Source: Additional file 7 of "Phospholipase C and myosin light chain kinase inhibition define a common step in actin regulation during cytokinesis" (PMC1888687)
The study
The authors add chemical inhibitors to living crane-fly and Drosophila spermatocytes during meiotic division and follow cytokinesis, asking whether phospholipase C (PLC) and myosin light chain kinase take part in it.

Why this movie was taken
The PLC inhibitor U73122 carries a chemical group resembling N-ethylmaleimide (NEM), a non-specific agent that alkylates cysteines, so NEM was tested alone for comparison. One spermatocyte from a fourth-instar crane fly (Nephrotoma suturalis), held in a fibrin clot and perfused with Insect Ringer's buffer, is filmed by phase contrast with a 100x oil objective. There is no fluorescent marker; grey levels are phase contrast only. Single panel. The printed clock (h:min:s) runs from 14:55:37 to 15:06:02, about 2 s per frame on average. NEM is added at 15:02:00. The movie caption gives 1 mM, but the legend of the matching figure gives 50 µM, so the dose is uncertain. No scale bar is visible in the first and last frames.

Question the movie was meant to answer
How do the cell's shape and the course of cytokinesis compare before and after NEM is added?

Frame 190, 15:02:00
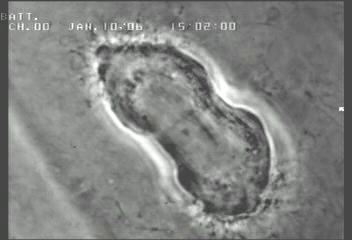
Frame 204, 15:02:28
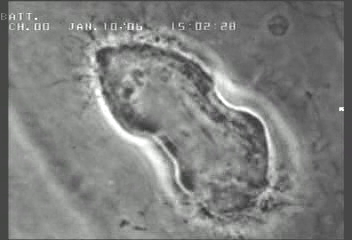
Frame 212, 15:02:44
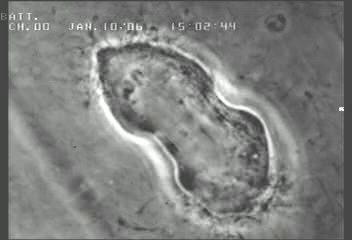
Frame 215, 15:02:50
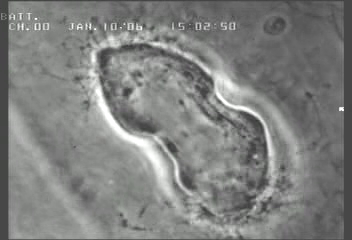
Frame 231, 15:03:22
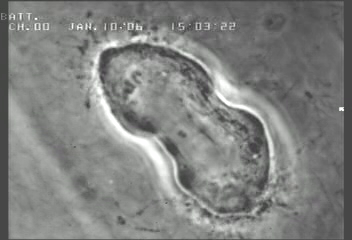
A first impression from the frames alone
A closing furrow stops within about half a minute of NEM and then holds without reopening. Frames: the waist narrows steadily up to 15:02:00, narrows by at most a few percent more by 15:02:28, then stays almost the same width to 15:06:02. Known: NEM alkylates accessible cysteines, including those of myosin. Inference: shortening is lost while the constriction is still borne, so the ring or cortex may be locked (rigor-like or crosslinked) rather than dismantled. If so, stopping contraction and keeping the furrow in place would be separable steps. A spontaneous pause, or a disturbance from the perfusion and refocusing at the same moment, is not excluded.

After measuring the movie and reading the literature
NEM halts a closing furrow without reopening it
In one filmed crane-fly sperm-forming cell, the waist stopped narrowing within half a minute of adding the cysteine-reactive chemical NEM and stayed almost the same width for nearly four more minutes, as the source paper itself reports.

What could not be tested comes first: nobody measured tension or myosin in an NEM-stalled furrow, and the files hold no mock-perfused cell. The cause of the hold is therefore open.

The arrest itself is clear in the one crane-fly cell filmed with NEM. The waist narrowed by 7.3-7.6 pixels per minute until 15:02:00 with no slowing in the last forty seconds. Half a minute later it measured 73.6 px, and it stayed within a few pixels until 15:06:02, when about 26 px more should have been lost. The step across the blurred interval cannot be read closely, because refocusing changes how the edge looks.

Two results count against an easy reading. On a fixed line the untreated cell seems to pause for about 80 seconds before closing on, although the paper's plot shows no clear plateau. The ET-18-OCH3 cell also holds briefly between perfusion and reopening. A short stall is therefore weak evidence. The NEM hold is longer, about 3.5 minutes here and some 15 minutes in Figure 4C, through washout. Perfusion as such does not stop closing: the U73122 cell, blurred in the same way, went on from about 82 to 73 px, and none of nine Drosophila cells given solvent alone failed (Fig 3D). The second NEM movie keeps its furrows while large blebs grow, but its width could not be measured.

A locked ring goes further than the evidence. NEM quietens much of the cell: internal change over 28 s falls from 0.120 to 0.038 with little change in background, and motion in the polar fringe halves. Some of the earlier change is furrowing itself. In other, fixed NEM cells the authors saw broken or missing cortical actin, no build-up at the poles, and a compact equatorial band in five of seven. The furrow may stay because nothing is left to pull it open; a passive, load-bearing band is possible too. Motor-dead myosin work in C. elegans fits arrest but does not show locking.

The finding is not new. It is the point of the paper's NEM section: immediate arrest, no regression, no resumption after washout, with this cell shown and plotted in Figure 4. The plot shows two things the text passes over, both read by eye from single cells: the crane-fly waist creeps wider by about 1 um, against a strict lock, and the Drosophila waist shrinks by some 3 um after NEM, against complete arrest there. I claim arrest only for the crane-fly cell, already in the source paper, with its mechanism open.

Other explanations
(1) Locked, load-bearing ring (rigor-like or crosslinked), the first reader's inference: about 25%. For: compact equatorial band in 5 of 7 fixed cells, no recovery after washout, and furrow reopening with U73122, ET-18 and ML-7, which empty the ring. Against: ring F-actin 'dramatically reduced'; Fig 4C creeps from about 14.3 to 15.5 um over roughly ten minutes (by eye); phospho-myosin after NEM is absent from Fig 7. (2) General poisoning or fixation-like stiffening with nothing specific to cytokinesis: about 15%. For: motion falls cell-wide and NEM is non-specific. Against: Drosophila cells keep blebbing. (3) Perfusion or refocusing, or a spontaneous pause: about 5%. For: an apparent pause of about 80 s in untreated S1, and a short hold in S5 between perfusion (frame about 78) and reopening (frame about 120). Against: S3 was perfused and blurred in the same way yet went on closing, about 82 to 73 px over frames 55-100, and to about 5 min in Fig 2F; 0 of 9 DMSO-only Drosophila cells failed (Fig 3D); arrest here lasts through washout. (4) Edge or focus artefact: not for the arrest, possible for the first few pixels.

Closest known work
PMC1888687 (source, opened) is nearest: the same observation in the same cell, plotted longer and with washout; it differs only in not proposing a locked ring, so nothing observational is left as new. PMC6857588 (opened, passages): motor-dead, actin-binding myosin does not support C. elegans cytokinesis and motor activity sets constriction speed; mutations, not acute alkylation. PMC8065111 (opened, passages): polar actin depletion is needed for a stable furrow in mammalian cells; no NEM. PMC5344676 and PMC5673306: abstracts in search only, on motor versus crosslinking roles and on laser cutting of the cortex. Searches for NEM or sulfhydryl reagents and cytokinesis found no openly licensed paper other than the source.

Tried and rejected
The minimum-width estimator's late narrowing (-2.3 px/min) was rejected as edge hopping. The S8 line was unusable because of a growing bleb, a neighbour and drift. In S3 the tracker loses edges before about frame 25 and after about frame 100, so only frames 55-100 are used. The step at NEM addition was not read as contraction because focus changed. Slow reopening is not claimed because 2-3 px is close to the focus error.

